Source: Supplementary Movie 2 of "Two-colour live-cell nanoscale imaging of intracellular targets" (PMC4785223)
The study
The authors test a pair of membrane-permeable dyes, SiR and ATTO590, attached to Halo- and SNAP-tagged proteins, for two-colour STED super-resolution imaging of structures inside living cells.

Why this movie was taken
It is part of the test of the dyes on two organelles. A living COS-7 cell (monkey kidney, fibroblast-like) expresses Halo-Sec61β, marking the endoplasmic reticulum (ER; SiR, magenta), and SNAP-OMP25, marking the outer mitochondrial membrane (ATTO590, green). No drug treatment is described for these cells. The movie is a single-panel, two-colour crop from the larger field of Supplementary Movie 1, filmed at 37 °C. The colours were recorded line by line, about 2 s per two-colour frame, with 20 nm pixels in the original recording. The six frames carry a clock running from 00:26 to 00:36, read here as minutes:seconds (about 10 s). Images were corrected for bleaching and deconvolved. Scale bar 500 nm.

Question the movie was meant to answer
How do the position and shape of the ER and the mitochondrial membrane, and their arrangement relative to each other, compare from frame to frame?

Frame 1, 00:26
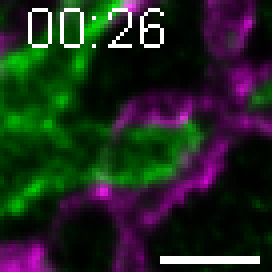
The ER and a mitochondrion lie side by side here, and the question is how that pairing changes over seconds. Sec61β, a tail-anchored ER membrane protein, reports the ER's tubules and small sheets. OMP25, anchored in the outer mitochondrial membrane, reports the mitochondrial surface rather than the matrix. In other work, motors and growing microtubules pull on both organelles, while tethers hold their membranes about 10–30 nm apart at contact sites, where lipids and calcium pass (PMC7314981) and where ER tubules can encircle and constrict mitochondria before fission (PMC4574297).

At this moment a mitochondrial lobe about 300 nm wide projects from, or abuts, a larger OMP25-labelled body. Its rim is brighter than its interior, as expected for a label confined to the outer membrane. The ER surrounds nearly all of it: Sec61β lies directly against one flank, with the two signals partly merging, while a tubule along the opposite side merges with the rim near the tip but is separated from the rest of that flank by a narrow dim gap. A bright ER spot abuts the lobe's base, and a faint ER strand crosses the base from flank to flank, over or under the mitochondrion, along a weak OMP25 ridge. Such closeness is compatible with contact sites, but STED cannot resolve the tether gap, and one frame cannot show whether the organelles are held together.

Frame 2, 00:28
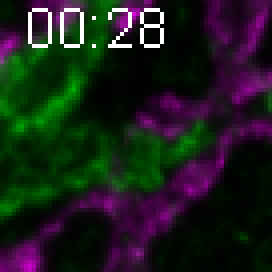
The mitochondrial lobe has changed shape within about 2 s, and the ER beside it has shifted too. The lobe's rounded, rimmed outline has given way to a broader base and a tapering outer part roughly half its former width, while its tip stays near the same place. The OMP25 signal still joins the two parts, so this is narrowing, not fission.

Sec61β still borders both flanks, but the strong merging of the two labels seen at 00:26 has mostly gone, even at the lobe's base, where only a trace remains. On the closely apposed side the ER has broken into spots around a small loop and sits slightly further inward, beside the narrowed part. On the opposite side, the tubule has locally broadened into a patch opposite the new notch, possibly a small sheet or tubules drawn together. The ER stays near the lobe, but the rapid loss of overlap argues against one fixed, extended contact. ER-assisted constriction is one possibility, as in fission seen elsewhere, yet the only ER crossing the lobe is the strand at its base, now fainter, and not at the narrowed part. Motor pulling, or the lobe tilting out of the thin focal plane, could give the same outline.

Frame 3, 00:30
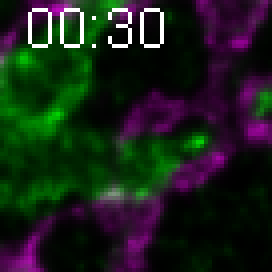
The mitochondrial lobe has become more uneven: its tapering outer part is now a compact OMP25 spot near the former tip, joined to the base by a narrow neck about a quarter as bright as the spot. That could be very thin membrane, the start of separation, or membrane tilted out of focus; two seconds of dimming does not establish fission.

The ER has swapped sides in its closeness. On the formerly apposed flank, the Sec61β spots now form a more continuous loop, probably tubules re-fusing or returning to focus, and a dark gap opens between it and the outer lobe. On the opposite flank, the ER patch now meets the lobe's widened edge. The ER therefore does not visibly encircle the dim neck, which weakens ER-assisted constriction.

At the lobe's base, the two labels again overlap, and more strongly than before, beside a small ER sheet or tubule junction. ER has stayed next to this site in all three frames while the flanks rearranged, although the overlap itself had nearly lapsed at 00:28. That makes it the better candidate for a tethered contact, but a weak one, and overlap in depth remains possible.

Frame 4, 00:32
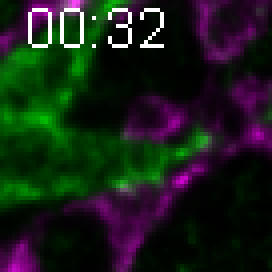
The mitochondrial lobe is still in one piece: OMP25 now runs from its base through a narrow, beaded extension to the tip. That weakens the start-of-separation reading at 00:30. The dim neck was more likely thin membrane, or membrane briefly out of focus, than a cut. A thin tubule drawn out by a motor would fit this shape, but the tip has barely advanced, so pulling remains a guess.

The ER has rearranged again around it. The patch that met the lobe's widened edge has thinned into a beaded strand, leaving a dark gap there, so that apposition was brief. The loop on the other flank has opened, with its near side along the lobe's base and still separated from the extension. Slight mixing of the labels now appears at the tip.

At the base, the overlap persists but is smaller and has shifted slightly tipward, while the adjoining ER junction now has brighter edges and a dimmer centre. A contact that slides with the membranes is plausible; overlap in depth is not excluded.

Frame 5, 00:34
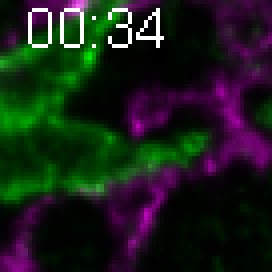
The mitochondrial extension is thickening rather than being drawn out. Within 2 s OMP25 shows a broader finger ending in a small bulb with a dimmer centre, while the tip has stayed near its former place. This weakens the motor-drawn tubule idea; membrane redistribution or rotation into focus fits better. The wider base has retreated from the tip to a rounded shoulder, but OMP25 signal still joins it to the finger.

The ER now joins up around the finger's end: a thin Sec61β strand links the flank loop to a thicker, more continuous tubule beyond the tip. ER tubules can extend and fuse this quickly, but faint signal there earlier means refocusing could also explain it. A dark gap replaces the mixed signal at the tip, so that closeness was brief.

Along the opposite flank, closeness has spread. The edge of the ER junction now merges with the near half of the finger, and the overlap at the base extends away from the tip, where a separate ER strand ran before; together they make a nearly continuous line about 400 nm long. The ER may be sliding or spreading along the mitochondrion there, though overlap in depth remains possible.

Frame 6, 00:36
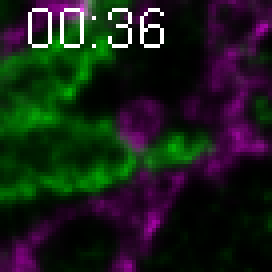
The mitochondrion now looks pinched between its wide base and the finger, with ER on both sides of the neck. OMP25 forms a rounded rim closing the end of the base, and a bridge about 100 nm wide and roughly half as bright as either side still reaches the finger. The Sec61β loop has become a rounder ring and moved into the notch, strands of the ER junction approach from the other flank, and faint Sec61β signal links the two across the neck. This revives the ER-assisted constriction discounted at 00:30. But the neck at 00:30 was dimmer and refilled, so fission is not shown; and an ER strand also crossed the wide lobe's base at 00:26, so ER could simply be passing above or below thin membrane.

The ER strand around the finger's end has broken into an isolated patch, so that link was brief or has left focus. The finger's tip now curves toward the ER beyond it, with slight mixing again.

The long-lived overlap along the base is gone, and a narrow gap separates most of that rim from the ER. This weakens my earlier choice of that site as a stable tethered contact: over these ten seconds, closeness mostly shifts from place to place.

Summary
The ER and mitochondria are separate membrane systems that exchange lipids and calcium where they come close. In other work, tethers hold such sites together while motors and microtubules move both organelles. Here Sec61β shows the ER network and OMP25 the mitochondrial outer membrane.

At 00:26 a rimmed mitochondrial lobe, about 300 nm wide, has ER along both flanks and a faint ER strand across its base. By 00:28 its outer part has narrowed to about half. At 00:30 only a dim neck reaches a compact spot near the tip, but a continuous beaded extension is back at 00:32. At 00:34 the extension is a thicker finger, while the wide base has receded to a shoulder. At 00:36 a neck about 100 nm wide separates base and finger, with ER on both sides and faint ER signal across it. Fission is not shown.

The ER remodels meanwhile: a patch thins, a loop opens and rounds up, and a strand beyond the finger appears and then breaks up. Membrane flow, pulling and movement through focus could all contribute.

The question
The movie answers this partly. It shows clearly that both organelles change shape between frames about 2 s apart, and that the ER stays near the mitochondrion while the places of closest approach change. The lobe becomes a finger (00:26 to 00:34) with its tip staying within roughly 100 nm. Overlap along the base is present at 00:26, nearly lapses at 00:28, returns from 00:30 to 00:34 in shifting positions, and is gone at 00:36. At 00:34 overlap also runs along the near half of the finger. ER flanks a mitochondrial neck on both sides only at 00:36.

The movie cannot show whether the membranes are tethered, whether ER causes the narrowing, or what happens in depth. It covers one region for ten seconds, and movement between frames is unseen. Light stress from STED, which can swell mitochondria with some dyes (PMC9907107), is not controlled for.

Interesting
The mitochondrial neck at 00:36 has ER on both sides. It could be an ER-associated constriction or simply crossing membranes. In the companion Supplementary Movie 1, from which this is cropped, ER already crosses the base of the still-wide lobe in most earlier frames, and for about 24 s after this clip OMP25 still links base and finger while ER signal recurs over the neck. So ER crossing did not mean narrowing, and no fission followed in that time. Another possibility is a tubule starting at an ER contact, as reported in COS-7 cells (PMC7478960), although here the tip hardly advances. Confidence in constriction is low. Longer 3D imaging with labelled Drp1, the fission GTPase, and a matrix marker would test it.

An ER loop roughly 200 nm across shifts by about 100 nm toward the base, mostly from 00:32 to 00:36, as the shoulder recedes, ending in the notch. The two membranes might be mechanically coupled. Confidence is moderate for the shift and low for coupling. Tracking many pairs, with and without tether proteins such as PDZD8 (PMC6069729), would test it.

OMP25 ridges cross the larger mitochondrial body, notably at 00:28, dividing it into dim compartments. An outer-membrane label should not line cristae, so the body may be several touching or folded mitochondria. The start of Supplementary Movie 1 supports this: the same area shows several rimmed compartments with ER between them, the lobe being one. Confidence is moderate, as out-of-focus membrane could contribute. A matrix marker with photoactivation, or correlative electron microscopy, would show whether the compartments are continuous.

